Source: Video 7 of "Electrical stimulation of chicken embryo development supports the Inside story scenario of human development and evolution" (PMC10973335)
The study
The author applies brief electric pulses to the heads of living chicken embryos (ISA Brown strain, about day 3 of incubation, stages HH18-20) and films the tissue, blood vessels and head position afterwards.

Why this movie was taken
It belongs to the experiments with stronger pulses (the caption says above 0.1 V, the text above 0.2 V; the exact value here is not given) and looks at the blood vessels. The view is an unstained, greyscale close-up of the head at 10X; there is no fluorescent marker. The paired tungsten electrodes, insulated except at the tips, enter from the left in the first frame. They are normally brought almost into contact with the head in the midbrain area, pulsed for about 1 s, then quickly removed. Single panel, total time about 25 min over 68 frames; the frame interval for this movie is not stated (most movies in the paper use 10 s). No clock or scale bar is seen in the two frames checked.

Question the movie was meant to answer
Do the blood vessels and the surrounding head tissue change after the electric pulse, and if so how and when?

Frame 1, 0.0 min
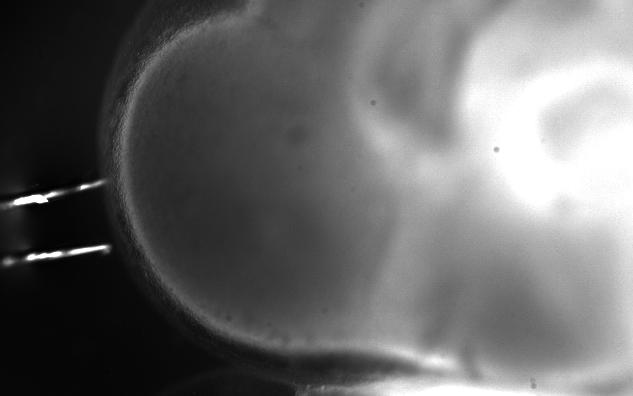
At about day 3, the chick midbrain is a fluid-filled vesicle: a thin neuroepithelium, held distended by the pressure of the fluid inside, wrapped in loose head mesenchyme and a surface ectoderm. Here it forms the large rounded dome facing the electrodes, its smooth, uninterrupted convex outline suggesting an inflated, intact wall; the outer rim is probably ectoderm and mesenchyme over the neural wall. The brighter ring-like structure deeper in the head is probably the developing eye.

In embryos of this age, the beating heart already drives blood through a head plexus of thin endothelial tubes with little mature smooth muscle. Without a stain, vessels show up only where haemoglobin absorbs light or their walls scatter it, and at this focus I cannot trace any with confidence.

The two electrode tips sit almost at the midbrain surface, so current should be strongest in the nearby wall. A strong pulse could trigger contraction of cells, perhaps through calcium entry and actomyosin, or permeabilise membranes and damage endothelium; vessels might then narrow, widen, leak or lose flow. The tissue shows no obvious contraction, collapse or bleeding, so this is the apparent baseline, although one frame cannot show flow or exactly when the pulse is delivered.

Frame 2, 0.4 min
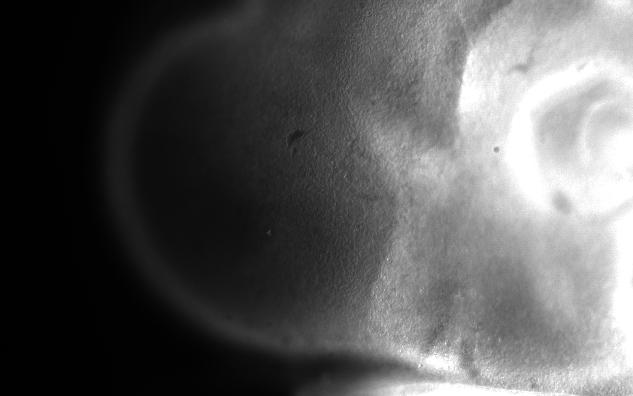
The midbrain has kept its shape: the dome remains inflated, with its edge in nearly the same place, so the fluid-filled vesicle has neither visibly collapsed nor shrunk. The electrodes are gone, which fits the pulse having been given and the tips withdrawn, although the pulse itself cannot be seen.

The plane of focus has moved to the flank of the head facing the viewer, so the newly visible detail is not a tissue response. The fine, pebbled texture over the midbrain and toward the eye is probably surface ectoderm and the mesenchyme just beneath it. The eye now shows nested rings, probably the lens within the optic cup, which supports its earlier identification.

I still cannot trace a vessel with certainty. Early narrowing or loss of flow could therefore be under way unseen, since constriction or leakage in this thin-walled plexus could begin without deforming the head. This frame is the better reference for later vascular change, though it probably already follows the pulse.

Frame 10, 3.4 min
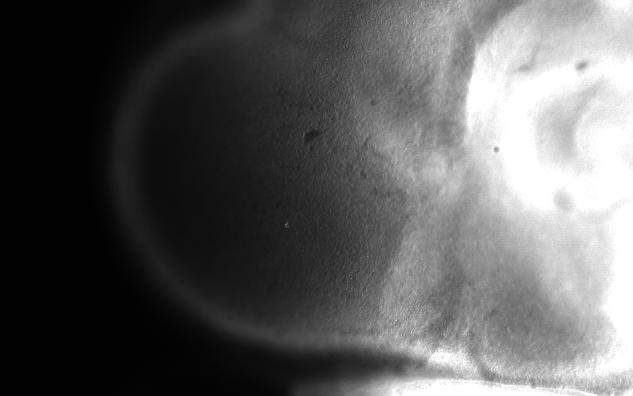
The head tissue is moving toward the eye, fastest in the first minute and nearly stopping in that direction by 3 min. Surface marks on the midbrain flank travel two to four times as far as the dome's outer edge or the marks on the eye, so tissue between midbrain and eye shortens by about 5%. A uniform drift would move everything equally; the head is probably rolling slightly, or the surface layer is being drawn toward the eye. The decelerating course would fit a brief pull followed by viscoelastic settling, perhaps from actomyosin contraction after the pulse, but mechanical recovery after electrode withdrawal could look the same.

The midbrain outline also draws in slightly during the first 1.5 min, by about 2% of its radius, and then holds. That is close to what settling focus could produce, and it argues against major fluid loss.

Meanwhile, the tissue between midbrain and eye develops a more distinct dark band, clearest by 3 min. More blood in a widening head vein could darken it through haemoglobin absorption; a crease forming as tissue is compressed or turned is equally plausible. A separate short dark line beside it, running to the head margin, is already present at 0.4 min. Without visible blood cells or vessel walls, I cannot call this a vascular response, and no clear haemorrhage is seen.

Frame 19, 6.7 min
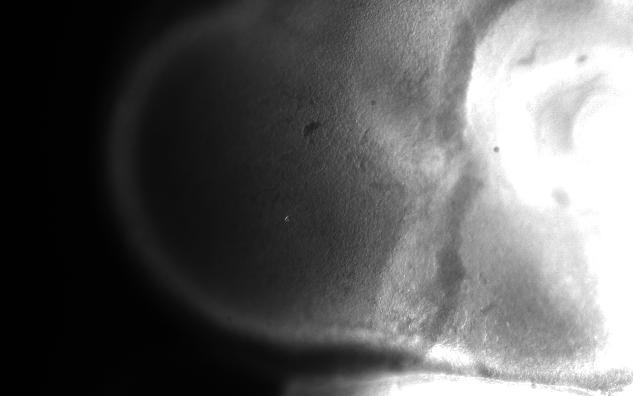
A blood vessel between midbrain and eye is filling with blood and widening. The vague band of 3.4 min darkens steadily and gains sharp, nearly parallel edges, becoming by 6.7 min a continuous tube with a darker swelling midway and a short fork near the eye. Its stretch near the eye broadens by about 30% as it darkens. A similar band along the eye's border also darkens. This favours a vessel, probably a head vein, over the crease I considered earlier, and the surface texture stays sharp, making refocusing a weaker explanation.

Either more blood is arriving or less is leaving. The author attributes this movie's response to vasodilation after stimulation of the heart, and in his companion films of embryos with raised heart tone a vein between midbrain and eye darkens and widens in a similar way over minutes. Slowed outflow could look the same in one vessel. At this age a thin, compliant vein is more likely to be stretched passively by the blood inside than relaxed by its own muscle. Still frames cannot show flow. The mostly sharp edges argue against extensive bleeding.

The midbrain remains inflated. It now shifts slowly along the vein, away from the forebrain and probably toward the hindbrain, by about 4% of its radius; flank, vein and eye go with it, so the whole head is moving. The short line beside the vein fades as the vein darkens.

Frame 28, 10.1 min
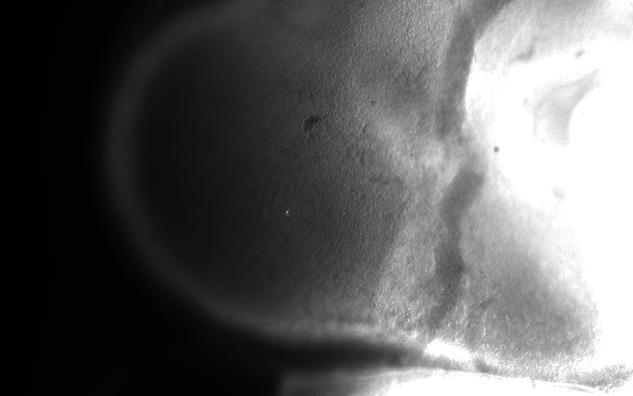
The vein between midbrain and eye keeps dilating, mainly in the segment nearer the eye. This segment broadens by another fifth and darkens between 6.7 and about 9 min, then changes little; it is now roughly one and a half times as wide as at 3.4 min. The swelling and the paler neck above it gain only a little. The short fork I described now looks like a blunt, filled end, so it was probably incomplete filling rather than a branch. The band along the eye border also darkens and becomes more uniform, which suggests that a length of the drainage is affected rather than one local spot.

A compliant, muscle-poor vein would fill this way if inflow exceeded drainage, whether a stronger heartbeat delivers more blood or outflow is impeded. A weakened heartbeat fits less easily, because a failing pump should lower the pressure that stretches the wall, although local pooling cannot be excluded. A pale gap still separates the two dark stretches: collapse, narrowing or a deeper course are all possible. The edges stay sharp, so there is no sign of major leakage.

The midbrain stays inflated with an unchanged radius. Midbrain, vessel and eye continue to shift together along the vein, a little more slowly than before, so this is mainly whole-head movement, unlike the uneven motion of the first minutes.

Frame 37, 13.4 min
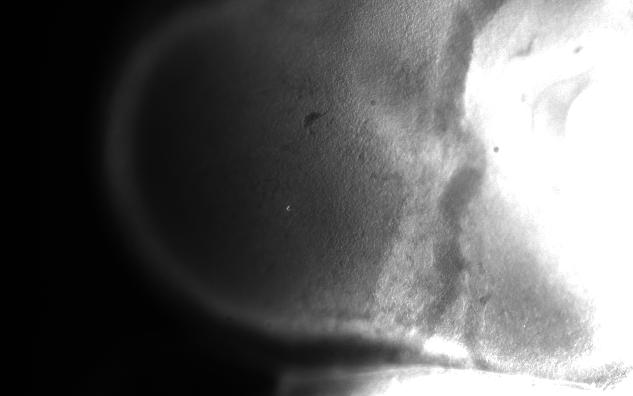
The head vein has reached its full width. The stretch nearest the eye broadens hardly at all, stays dark, and its rounded end becomes more sharply outlined, while the midway swelling is already paling slightly. Filling and drainage may now be nearly balanced, as expected when a compliant wall has been stretched to a new equilibrium; blood simply held in place would also look stable.

Beside the vein's far end, the faint strip running toward the head margin darkens again. It is not a newly filled channel: the same line was dark at 0.4 to 3.4 min, faded while the vein was filling, and had thin bright borders by 6.7 min. A furrow that opens and closes as the head turns explains this more simply than a tributary, although a small vessel emptying and refilling is possible.

The pale gap along the vein also greys on its eye side and gains a rounded edge continuous with both dark stretches. This makes a single vein, poorly filled or lying deeper there, more likely than two separate vessels, and weakens the case for complete collapse.

No dark patch spreads into the mesenchyme, so the endothelium appears intact; flow remains unresolved. The midbrain stays inflated and moves slowly together with the vein and eye, so the tissue shows no new local contraction.

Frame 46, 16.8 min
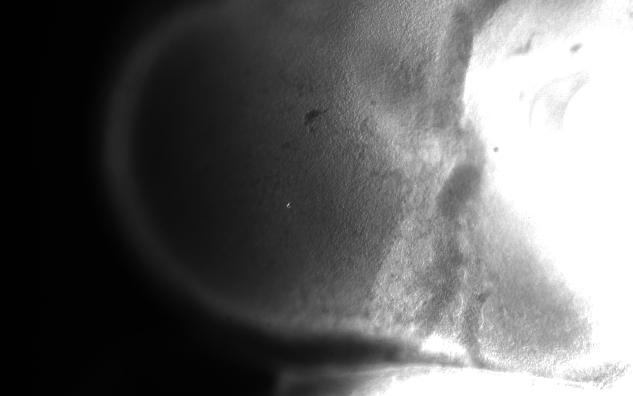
The head vein no longer changes evenly along its length: the stretch nearest the eye is at its darkest and sharpest, with a rounded end, while the middle and far stretches gradually pale and lose their crisp edges. By 16.8 min the midway swelling has merged into a broader, mottled band. Blood may be shifting or draining out of this part. Slight leakage through stressed endothelium, or swelling of the overlying mesenchyme that scatters light, could also blur it. The tissue over it is indeed becoming more coarsely textured, so part of the paling probably lies above the vessel. I see no dark patch spreading outward, so a large haemorrhage remains unlikely, but intact walls are now less certain there than I suggested earlier.

Meanwhile, the narrow strip beside the vein's far end darkens further and widens between its bright borders, which also become more distinct. A surface furrow deepening there fits best; a side channel receiving displaced blood remains possible.

The midbrain stays inflated and its slow shift has almost ended, so gross head contraction does not explain the redistribution. Flow itself remains unresolved.

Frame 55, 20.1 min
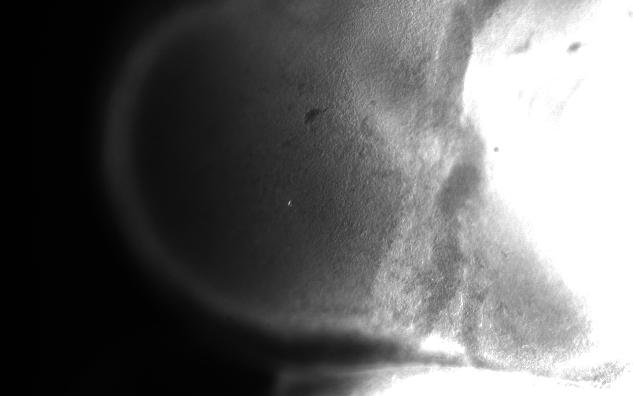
The head vein is near a plateau: it stays wide, and the paling and blurring of its middle and far stretches has largely stopped. The stretch nearest the eye keeps its width and rounded outline and pales only a little. A dilated vein that is still perfused would look like this, and so would one holding stationary blood; with frames about 22 s apart and no visible blood cells, the two cannot be separated. The middle stretch remains continuous with it as a mottled column that doesn't spread into the neighbouring mesenchyme. This weakens the case for ongoing leakage, though a small earlier leak remains possible.

Fine bright grains become more noticeable over the mottled stretch by 19 to 20 min. Ectoderm cells could be rounding or roughening through injury or drying, scattering light and hiding the vessel edges, so some of the earlier blurring may lie above the vein.

The strip beside the vein stops widening, and a dark spot along it fades while its bright borders persist. That again makes a tissue fold more likely than a filling side channel. The midbrain stays inflated and almost still.

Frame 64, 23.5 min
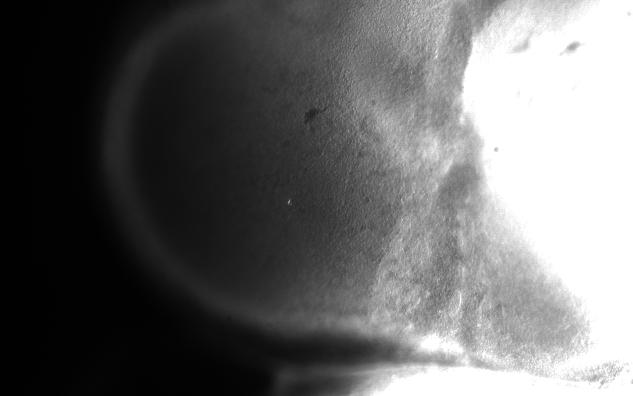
The dilated head vein is losing contrast again, now including the stretch nearest the eye, which had stayed dark and sharply rounded. That end pales slightly and its outline softens, mostly after 22 min, but its width does not change; the band along the eye border also becomes less distinct. The plateau I described at 20.1 min was therefore only a pause in contrast, not the start of a return to the narrow vessel seen early on.

Some blood may be leaving or redistributing, but the tissue over the vein is also becoming coarser and more mottled. Swollen mesenchyme or roughened, injured ectoderm would scatter more light and veil a vessel that is still full; a slight focus change could add to this. The fading is therefore not good evidence that the dilation has reversed. No dark patch spreads from the vein, so there is still no sign of a large haemorrhage.

The strip beside the vein keeps its bright borders and does not darken further, still favouring a fold. The midbrain remains inflated and nearly still, so these late changes occur without gross contraction or collapse.

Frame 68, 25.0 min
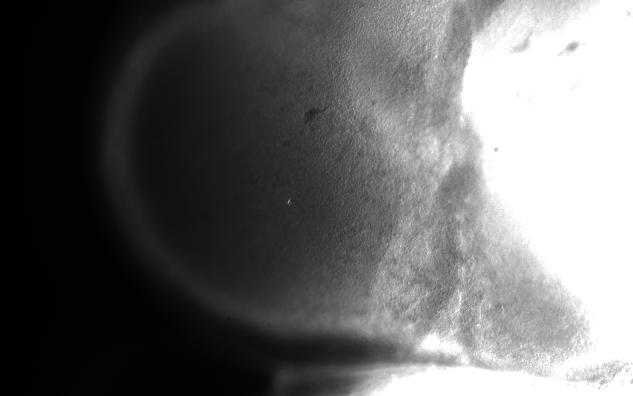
The head vein is still dilated at the end of the movie, with no clear further filling or narrowing. The stretch nearest the eye keeps its width and blunt, rounded end; it is slightly paler than at 20 min but no longer fading clearly. The sharpness of its outline varies from one frame to the next without a trend. Unchanged width with lower contrast favours light scattering by the overlying tissue, or a small focus change, over a vein that has emptied.

Farther along, the vein remains a mottled column beneath coarse tissue. Its fine pattern changes from moment to moment without a consistent direction, so I read no cell movement or flow into it. The bright-edged fold beside it persists.

The midbrain remains inflated and still, so the lasting change is vascular and superficial rather than a collapse of the head. A compliant vein stretched by extra blood fits best. The author attributes the dilation to heart stimulation by the pulse; that is consistent with what is seen, but the heart is out of view, and impaired local drainage cannot be excluded without visible flow or a matched unstimulated control.

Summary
The day-3 chick midbrain is a fluid-inflated vesicle wrapped in mesenchyme and ectoderm, drained by thin, compliant veins probably with little smooth muscle. Electrodes face it at 0.0 min and are gone by 0.4 min; the pulse itself is not visible. Over the next 3 min the flank surface shifts toward the eye two to four times as far as the dome edge, then slows, fitting either slight rolling of the head or a brief surface pull. From about 3 min the whole head instead shifts slowly along the vein, probably toward the hindbrain, by about 10% of the midbrain's radius, nearly stopping by 17 min.

From about 3.4 min a band between midbrain and eye darkens. By 6.7 min it is a sharp-edged tube, probably a head vein filling with blood. Its stretch nearest the eye widens by roughly half by 10 min, then holds that width to the end. The middle stretch is sharpest around 7–10 min, the eye end around 15–17 min. A band along the eye border darkens too. From 13.4 to 16.8 min the middle and far stretches pale and blur while the overlying tissue coarsens. At 25.0 min a softer, mottled dark column persists. The midbrain stays inflated throughout, without visible large haemorrhage.

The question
Yes, the vessel changes: after electrode withdrawal a probable head vein fills and dilates, beginning near 3.4 min, clear at 6.7 min and at nearly full width by 10 min. It later loses definition but not width. This fits the author's reading, vasodilation after heart stimulation, and resembles the vein dilation in his films of embryos with raised heart tone. The surrounding tissue shifts early and later turns coarse and mottled, which may reflect swelling or surface injury. The midbrain neither collapses nor visibly swells.

The movie cannot by itself establish that the pulse caused this: focus changed between 0.0 and 0.4 min, so no matched vascular baseline exists, and it has no unstimulated control. In the author's film of an unstimulated head no comparable vein appears, but that is another embryo at lower magnification. Nor does this movie show the heart, blood flow or leakage, so greater inflow and impeded outflow cannot be separated.

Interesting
First, the vein fills over minutes, long after a roughly 1 s pulse. This could mean a lasting rise in heart output stretching a passive vein, or pooling behind impaired drainage. I am confident of the filling and widening, moderately of the first cause. Filming the heart and vein together, with labelled blood cells and sham-pulsed embryos, would separate these.

Second, vessel edges blur as the overlying tissue coarsens, from 13.4 to 25.0 min, although the eye end keeps its width. Mild plasma leakage with mesenchymal swelling, or ectoderm injury or drying, could explain it; confidence in any one is low. Intravascular fluorescent dextran would report leakage, a membrane-impermeant dye would mark injured cells, and humidified controls would test drying.

Third, the short line beside the vein is dark at 0.4–3.4 min, fades while the vein fills, and returns from about 10 min with bright borders. A furrow reshaped by the turning head is most likely, but a small vessel exchanging blood with the vein is possible; confidence is low. Labelled plasma would decide. The loss of the eye's rings in glare is not a tissue change to rely on, because midbrain, eye and background all brighten together.

